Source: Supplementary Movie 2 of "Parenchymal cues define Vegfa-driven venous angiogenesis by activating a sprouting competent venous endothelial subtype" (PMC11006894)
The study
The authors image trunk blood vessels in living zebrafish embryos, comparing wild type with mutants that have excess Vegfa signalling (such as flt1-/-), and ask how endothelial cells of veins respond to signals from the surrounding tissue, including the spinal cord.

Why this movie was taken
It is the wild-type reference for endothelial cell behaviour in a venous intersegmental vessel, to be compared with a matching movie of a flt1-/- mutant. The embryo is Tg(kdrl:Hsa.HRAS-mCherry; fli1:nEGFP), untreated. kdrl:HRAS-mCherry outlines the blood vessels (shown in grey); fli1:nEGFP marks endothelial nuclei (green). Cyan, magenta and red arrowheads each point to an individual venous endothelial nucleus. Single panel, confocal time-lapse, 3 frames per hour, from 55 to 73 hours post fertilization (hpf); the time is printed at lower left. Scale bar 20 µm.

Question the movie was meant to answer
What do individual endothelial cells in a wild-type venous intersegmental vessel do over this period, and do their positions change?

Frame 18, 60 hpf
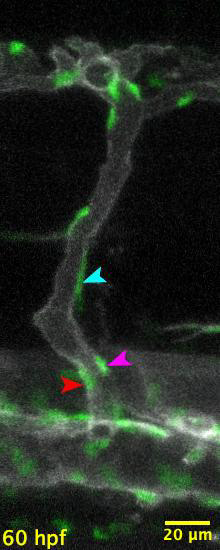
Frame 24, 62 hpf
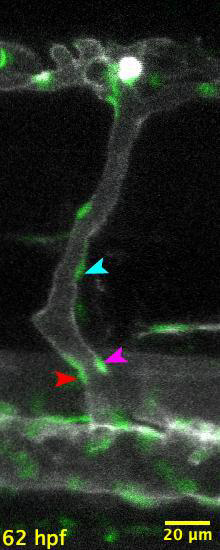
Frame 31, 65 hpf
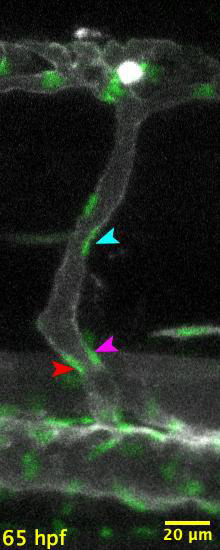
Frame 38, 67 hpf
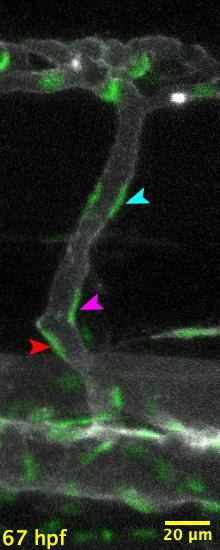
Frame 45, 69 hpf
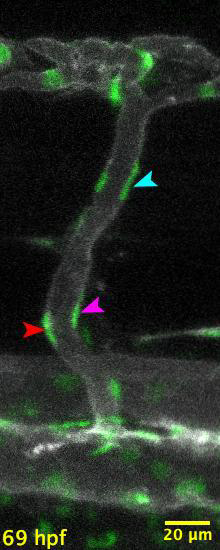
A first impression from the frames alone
Separated cells start their fastest dorsal movement in the same one to two hours. Seen: after hours of little progress, the magenta nucleus passes around the inner bend by roughly 12 µm between frames 32 and 34. In about the same window the red nucleus slides up its wall, cyan leaves the myoseptum level for its fastest climb, and a nucleus enters the base from the vein roof. These cells lie on both walls over much of the trunk. By about 69 hpf most have slowed. Established: flow against the cells' direction and Vegfa can both polarise endothelial migration. Inference: simultaneous starts suggest a shared trigger, such as a change in flow or pressure, or a release of junctional tension passed along the tube, more than four independent decisions. One vessel cannot exclude coincidence.

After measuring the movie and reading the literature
Vein cells advance together, but not in step
In one zebrafish vein, five of six tracked wall cells made ground upwards within the same three hours, but their fastest hours were spread over five hours, so a shared starting signal is not shown.

The claim needs flow and junction imaging, 3D tracks and more vessels; none of these is available. What follows concerns six nuclei in one wild-type vein.

In this vein, endothelial cells crawl from the belly side upwards against the blood stream. The first reader saw separated cells begin their fastest climb within the same one to two hours around 65-67 hpf and suggested a common trigger.

Part of this is there. Five of six nuclei gain ground upwards in frames 31-40, three hours. The most striking is the magenta one: almost still for ten hours, it travels 24 µm in one hour round the inner bend, twice the distance first stated. It passes a dimmer nucleus on the way. Both keep their total signal across the meeting, so the two were not confused.

The shared start is not shown. The fastest hours begin at frames 22 (cyan), 28, 30, 31 (magenta), 35 (base) and 37 (red): three of six in the claimed window, spread over five hours. Cyan's fastest hour comes three hours early and is followed by a pause. The dim nucleus moves about 19 µm downwards, then stays still while its neighbours climb.

Some measurements speak for clustering. With windows of 2.3-3 hours, best stretches lie closer together than in time-shifted tracks (p = 0.013-0.043). With 1-2 hours they do not (p = 0.07-0.23). Pooled speeds give anything from 0.02 to 0.54. None is corrected for a window picked by eye. Automatic tracks give p = 0.004-0.16, but 0.20-0.74 once magenta's jump is removed, so one cell carries that signal. The same test finds an artificial shared burst. In the flt1-/- movie it finds nothing significant (p = 0.13-0.75), although several nuclei advance late there.

The top of the vessel widened during the window while the rest hardly changed. That is not the uniform change a pressure pulse would be expected to give, but it is only indirect.

My reading is that cells climb in separate, intermittent steps whose slower parts overlap, with a possible local relay: magenta clears the bend, then a new cell enters the base and red advances. The cause of any burst is untested. The source paper already reports this migration and plots paths and distances without time. Flow-driven climbing in these veins is known (PMC6294260), and stochastic stepping is described in another venous plexus (PMC13723401). What is left is step timing in one vein, of low interest until repeated.

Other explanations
1. Local sequential coupling: one cell clears the bend and others follow. For: order magenta 31, base 35, red 37. Against: cyan, ahead of magenta, peaks both before and after it; red is on the opposite wall. The needed test, the same order in several vessels, cannot be run here. About 0.2.
2. Shared vessel-wide trigger (flow, pressure, junction release). For: the three-hour clustering (p = 0.013-0.043) and widening of the dorsal segment during the same frames. Against: staggered fastest hours, the faint nucleus not taking part, no uniform calibre change, no significant effect in Movie 3. The needed tests, flow and VE-cadherin imaging, cannot be run. About 0.12.
3. Identity swap making the magenta jump. For: nuclei overlap in frames 28-33. Against: both intensities conserved. About 0.04.
4. Drift or refocusing. Against: vertical drift below 1 px per frame and opposite motions at once. About 0.02.

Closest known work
Nearest: PMC6294260 (opened): venous flow drives cells up venous intersegmental vessels. Same vessel type and movement; no burst timing within a vessel in the passages read.
PMC13723401 (opened): flow coordinates collective migration in the sub-intestinal plexus, and tip cells show transient, stochastic dorsal steps. Same irregular stepping; different vessel.
PMC4895482 (opened): cells in venous intersegmental vessels polarise within 30 min of flow onset. A possible cue, not bursts.
PMC6119192 (opened): junction-based lamellipodia oscillate over about 6 min. Stepwise, far faster.
PMC6594931 (opened): cohesive to-and-fro movement in mouse sprouts in vitro.
Left as new: the timing of steps for six nuclei in one vein, including one 24 µm step in an hour.

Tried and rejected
Arrowhead positions as tracks: rejected, hand-placed. Full-width kymograph: merges walls, replaced by one per wall. Identity swap: rejected by conserved intensity. Calibre as a flow proxy: not uniform. Automatic pooled synchrony: significant at some thresholds only while magenta's jump is included. Hand-track tests depend on hand-read starting points, chosen window and 2D projection. Movie 3 was not hand-tracked.

